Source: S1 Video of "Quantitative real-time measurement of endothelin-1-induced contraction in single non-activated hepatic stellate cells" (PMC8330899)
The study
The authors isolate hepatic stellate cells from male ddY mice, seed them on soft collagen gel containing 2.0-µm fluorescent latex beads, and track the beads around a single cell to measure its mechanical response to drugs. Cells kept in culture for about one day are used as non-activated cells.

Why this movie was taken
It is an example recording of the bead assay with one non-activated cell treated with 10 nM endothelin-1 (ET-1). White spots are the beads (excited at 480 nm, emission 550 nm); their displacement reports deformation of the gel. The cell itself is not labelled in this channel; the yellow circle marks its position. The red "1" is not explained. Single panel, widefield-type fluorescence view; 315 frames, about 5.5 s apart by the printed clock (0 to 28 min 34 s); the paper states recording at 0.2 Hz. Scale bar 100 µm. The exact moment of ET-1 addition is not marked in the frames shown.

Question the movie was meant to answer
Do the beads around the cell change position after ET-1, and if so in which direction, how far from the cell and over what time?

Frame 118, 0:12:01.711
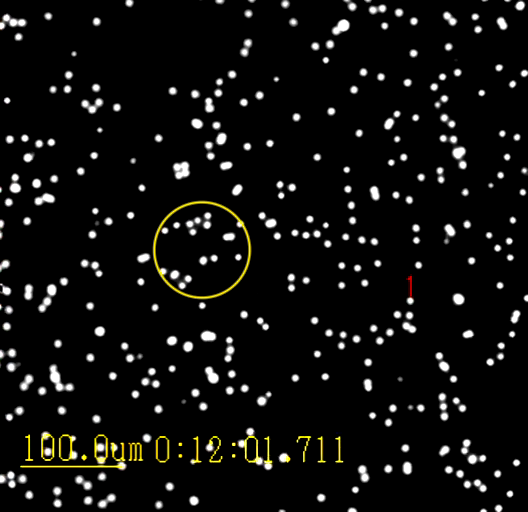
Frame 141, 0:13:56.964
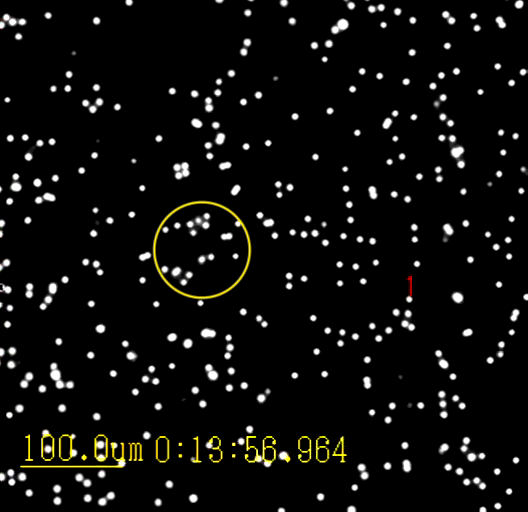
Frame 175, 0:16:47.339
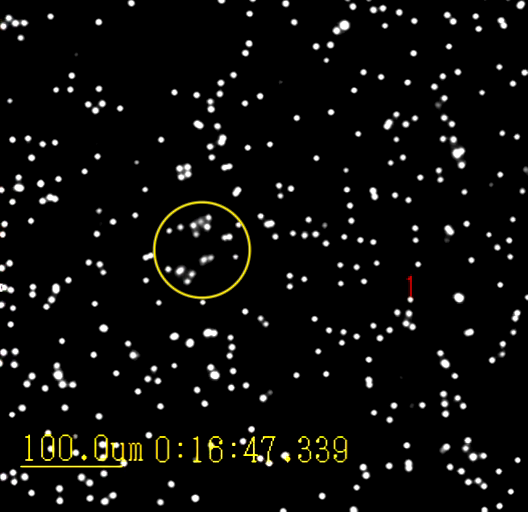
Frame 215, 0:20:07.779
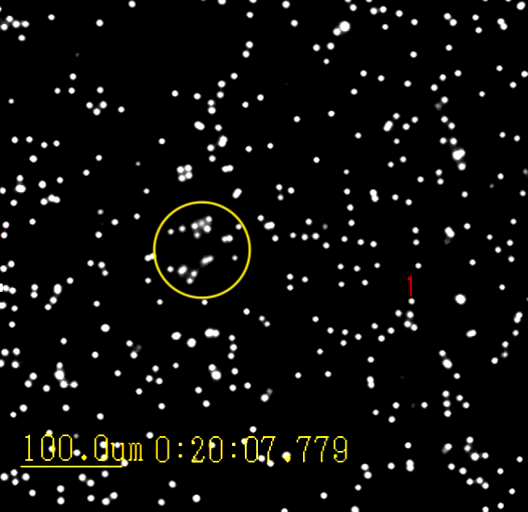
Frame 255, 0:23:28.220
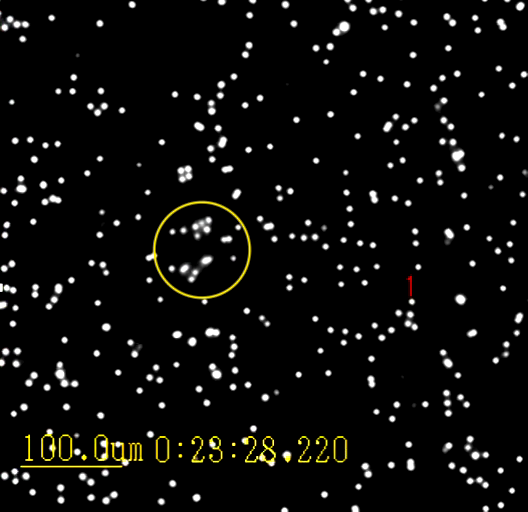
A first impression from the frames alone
Collagen on one side moves toward the cell almost as a rigid sheet, while the opposite side shows a graded pull. Seen: on the near-edge side, beads about 60 µm, 110 µm and 180 µm from the cell centre advance toward the cell by nearly the same amount between 11 min 12 s and the end. I read this from contact sheets, to about 1 µm. They keep their spacing along the pull, and the match holds at intermediate times. On the opposite side, displacement changes steadily with distance. Spacing does not depend on how drift is removed, so the asymmetry is not simply a drift error. Known: a small contractile source on a uniform elastic gel should give displacement that falls with distance on all sides. Inference: the collagen on that side may be joined by aligned or tensed fibres, poorly anchored to the dish, close to a free edge, or pushed by an unseen source. The cell's own shortening would then be transmitted as translation rather than stretch. If common, fixed-distance bead readouts would depend on gel anchorage as well as cell force.

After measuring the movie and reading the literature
Gel stretches on both sides of the cell
In this one recording of one cell, tracking every bead shows that the gel said to slide as a rigid sheet is in fact stretched over the whole contraction, and no difference from the opposite side could be detected, although a modest difference cannot be ruled out.

Limits first: this is one cell in one movie, with 19 beads in the critical strip. Fibre imaging, a wider field, a cell-free gel and further cells, which any mechanism would need, are not available.

When a hepatic stellate cell contracts on collagen, beads around it are drawn inward. The first reader proposed that on the side nearest the field edge the collagen slides as an almost rigid sheet, while the other side stretches. I tracked 356 beads through 315 frames. The circle lies 202 px from the left edge, at about 1 px per µm, so left is the near side.

Over the whole contraction the left side is not rigid. From frames 106-109 to the end, inward displacement there falls by 2.24 px per 100 px of distance (95% interval 0.91 to 2.89); on the right it falls by 1.52 (0.89 to 2.74). Before contraction both slopes are about zero. When I simulated a rigid left side with the real bead scatter, none of 3000 runs gave so steep a slope, and the left-right test detected the slab in 97 of 120 runs.

Across 24 overlapping variants, eight time windows by three geometries, the left-right difference included zero in all 24, and the left slope excluded zero in 19. Some results lean the other way. In 15 of 16 wedge-shaped samples the left is flatter than the right, though in all 8 strips it is steeper. In the late window, frames 200-210 to the end, the left slope cannot be distinguished from zero. A modest or late asymmetry therefore remains possible; the strong one described is not found.

The reading is understandable. Left beads at 58, 116 and 172 px moved 6.7, 6.8 and 6.1 px, but others at 50-72 px moved up to 9.8. The left also ends at about 200 px, while the right continues to about 320 px, where displacement is 3-4 px.

Decay is shallow overall, but its exponent cannot be separated from uniform gel shrinkage. Slow decay in fibrous matrix is known, and broad bead fields around single cells on collagen have been measured.

One irregularity is seen on the far side: vertical motion flips from +4.8 to -2.8 px across about 80 px. It may be a compaction band, as modelled, or a pull from an unseen cell; neither is tested.

All main and supplementary figures of the paper were viewed. They give time courses and averages, with no analysis by distance or side.

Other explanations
1. Rigid, tethered or free-edge sheet on the near side through the whole contraction (about 4%): needs a zero left slope; observed slope excludes it in the main test, and 0 of 3000 rigid simulations matched.
2. Milder asymmetry, or a left side that stops stretching only late (about 15%): not excluded; wedges and the late window lean this way, but the right also slows late (strip -0.56 against left -0.68).
3. Drift: present, cannot change slopes along a strip.
4. Focus or magnification: 0.1% scale change at refocusing against about 2% strain; frames 92-103 as start give the same answer.
5. Uniform gel shrinkage added to the pull: not separable; adding it moves the exponent from 0.40 to 0.09 with no better fit. It would act on both sides.
6. Heterogeneity on the far side: on the right, at x=360-450, vertical motion flips from +4.8 to -2.8 px between y=220-260 and y=300-340; on the left the flip is spread over about 200 px. This distorts the right wedges and may drive their steeper slopes (inference).

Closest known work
Nearest: PMC6478854 (opened, passages), beads on collagen around single myofibroblasts, with ellipsoid displacement fields hundreds of µm wide, measured by distance and sector; same assay type, other cell, over 8 h. PMC11244807 (opened, passages): states that displacement in fibrous matrix decays more slowly than linear elasticity (n below 1), and predicts dense bands radiating from one contracting cell; modelling. PMC5331102 (opened, passages): network models, long-range and in some geometries asymmetric fields. PMC10104511 (opened, passages): displacement beyond 100 µm in collagen. PMC3382645 (opened, passages): single smooth muscle cells displace collagen to 300 µm. PMC8330899: source. None of the passages read describes a one-sided rigid sheet. Left as new: nothing established; at most, the same known behaviour in a non-activated stellate cell.

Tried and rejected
Whole-contraction rigid slab: rejected. My earlier wording that the left stretches at least as much as the right: withdrawn, since it holds in strips (8 of 8) but not in wedges (1 of 16). My earlier count of six windows: a check has seven contraction windows; a check adds single frame 108. Late-only rigidity: neither shown nor excluded. Range and centre changes (7 settings x 2 geometries): difference includes zero in 14 of 14; sign again follows geometry. Above and below: shallow slopes with wide intervals, two of eight early-start wedge intervals reach zero or beyond in each direction or more, so not informative. Unique decay exponent: degenerate with shrinkage. Local strain map: no values within 100 px on the left, and 24 beads failed the neighbour check, many beside the cell where motion is steep. Not possible here: fibre imaging, wider field, cell-free gel, more cells.

